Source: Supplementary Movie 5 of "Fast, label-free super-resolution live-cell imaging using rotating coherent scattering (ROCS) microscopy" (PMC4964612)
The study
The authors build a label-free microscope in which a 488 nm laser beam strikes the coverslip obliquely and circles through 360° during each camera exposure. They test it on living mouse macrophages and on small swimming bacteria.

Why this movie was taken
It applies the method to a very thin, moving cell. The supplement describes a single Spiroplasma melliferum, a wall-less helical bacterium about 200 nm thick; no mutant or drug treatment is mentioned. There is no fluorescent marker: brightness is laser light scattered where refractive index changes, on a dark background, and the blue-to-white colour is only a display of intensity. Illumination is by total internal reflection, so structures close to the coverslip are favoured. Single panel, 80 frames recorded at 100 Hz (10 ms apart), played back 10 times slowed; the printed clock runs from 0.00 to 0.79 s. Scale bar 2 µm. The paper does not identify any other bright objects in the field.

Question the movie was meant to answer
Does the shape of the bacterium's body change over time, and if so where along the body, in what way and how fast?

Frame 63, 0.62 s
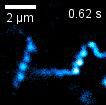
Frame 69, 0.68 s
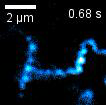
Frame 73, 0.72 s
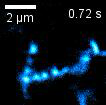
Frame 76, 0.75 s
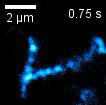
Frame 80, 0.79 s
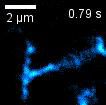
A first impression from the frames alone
Blur passes from the free end to the mid-body across the elbow. Frames: at 0.62-0.65 s the free end is a smooth, dim, unbeaded band while mid-body turns are bright and distinct. By 0.72-0.76 s this has reversed: the free end shows clear turns and the mid-body is a broad, faint band. Known: segments of a kinked helix counter-rotate, and the segment with less drag turns faster. Inference: once the tip was loaded by the neighbour (link from about 0.64 s), rotation may have shifted from the free end to the mid-body. This goes beyond the notes, which treat the two blurs separately. Lift out of the evanescent field could give both, but a paired swap at the time of contact is specific enough to test.

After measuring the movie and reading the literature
Blur swap is more likely tilt than spin
In one film of one corkscrew-shaped bacterium, blur does move once from the free end to the middle just after the tip meets a neighbour, but two untouched cells in the companion film also show their sharp and blurred halves trading places, so tilting away from the glass is a likelier cause than spin passed along the body.

What could not be tested comes first: height above the glass, rotation faster than the frame rate, and any second contact event. The cause is therefore inferred.

Spiroplasma swims by switching helix handedness at a moving kink, with the body turning in opposite directions on its two sides. The first reader proposed that a neighbour held the free end and passed rotation to the mid-body.

The swap of appearance is seen once, in one cell. In frames 62-68 the free end is dim with bead contrast near 0.14; in frames 70-76 it is brighter with contrast near 0.20. The mid-body widens at nearly constant light in frames 70-73, then loses about three quarters of its light by frames 78-79. The change follows the overlap with the neighbour by about 50-100 ms.

Some results favour the first reader. None of 44 overlapping test positions before contact shows so large a swap. Before contact, light and bead contrast even move in opposite directions (rank correlation -0.42, 50 frames), so dimness is not a reliable sign of lost beads. Constant light at frames 70-73 is the pattern assigned to spinning.

Others weigh against it. In Movie 4, 2 of 2 untouched cells measured reverse which half is better beaded, one by more than the contact swap and one by less; in both, light and contrast change together (correlations 0.71 and 0.59). During the contact period the main cell behaves the same way (0.68). The free end fades with distance from the elbow, as a tilted arm would. After contact its beads still drift about 1.1 px per frame, roughly 7 µm/s, close to published helix movement of 8.8 µm/s with 12 turns/s; sliding could also do this, and the drift before contact is too erratic to compare. At such rates the exposure removes only 2-3% of bead contrast; halving it needs about 60-70 turns/s.

The likeliest account, about 70%, is a kinked cell tilting in a layer nominally 70 nm deep, perhaps with a sideways sweep at the elbow. The authors say bacteria blur when leaving the coverslip but, in Figure 5 and the passages read, do not describe this swap. PMC9710875 shows free parts of glass-bound cells rotating, but not transfer of rotation on contact. That transfer remains possible at about 8-10%. The claim here covers one event in one cell. Kilohertz, two-plane imaging of lone and touching cells would decide.

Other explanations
1. Contact shifts rotation from free end to mid-body (about 10%). FOR: counter-rotation across kinks is known; free parts of glass-bound cells rotate; the swap follows contact and 0 of 44 earlier positions match it; mid-body onset at 70-73 keeps its light, the first reader's own sign of spin. AGAINST: 2 of 2 untouched cells reverse their better-beaded half; free-end beads still drift about 1.1 px/frame toward the elbow in frames 69-78 (about 7 µm/s, about 11 turns/s if rolling), near the published 8.8 µm/s and 12 turns/s, so there is no sign of stopping, though translation could give it and drift before frame 69 is too erratic for a before/after test; at 12-14 turns/s exposure blur costs only 2-3% of contrast, and halving it needs about 60-70 turns/s (idealised). Contact itself is overlap in projection; touch is unproven.
2. Sideways sweep or vibration as the elbow straightens, as the main cause (about 17%). FOR: broad elbow at constant light in 70-74. AGAINST: does not explain the later loss of light or the dim free end.
3. Compression, saturation or display scaling (about 3%). AGAINST: opposite changes in one frame; little saturation.
The overlapping neighbour may add light near the tip, but zones away from it (x 48-60) also brighten.

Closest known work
Nearest for the mechanism: PMC9710875 (passages opened). A free part of a partly glass-bound Spiroplasma or synthetic cell rotates; Spiroplasma helix movement 8.8 ± 2.8 µm/s, rotation 12.0 ± 3.6/s. Same: a held part and a rotating part. Differs: held by glass, no transfer upon meeting a cell.
Nearest for the blur: PMC4964612 (source, opened); blur explained as leaving the coverslip, this swap not described.
PMC8432965 (passages opened): counter-rotation across a kink, no contact loading. PMC7609405 (passages opened): review of kinking and rotation. PMC6244147 (passages opened): variable swimming, no segment blur or contact. PMC8975811 (passages opened): later ROCS paper on motion blur, no Spiroplasma in keyword hits.
Six searches found no report of contact-induced rotation transfer. What is left as new is one undescribed, contact-timed swap whose cause is untested.

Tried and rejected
Falling light as a complete account of lost beads: rejected (rho 0.01 across windows; -0.42 for free-end/mid-body ratios before contact). Random-time swaps in this cell as an explanation: not found (0 of 44). Elbow-anchored drift: unusable for rotation because the elbow moves; tip-anchored drift replaced because the tip is uncertain in the overlap; fixed-x drift used for frames 69-78 only, with weaker correlation at frame 71 (0.64). Tracing failed in 11 pre-contact frames, removed. Movie 4 halves come from straight-axis fits that also include kinked frames; the middle cell was lost in one frame. Not possible here: depth measurement, faster sampling, a second contact event. Macrophage movies were not opened.

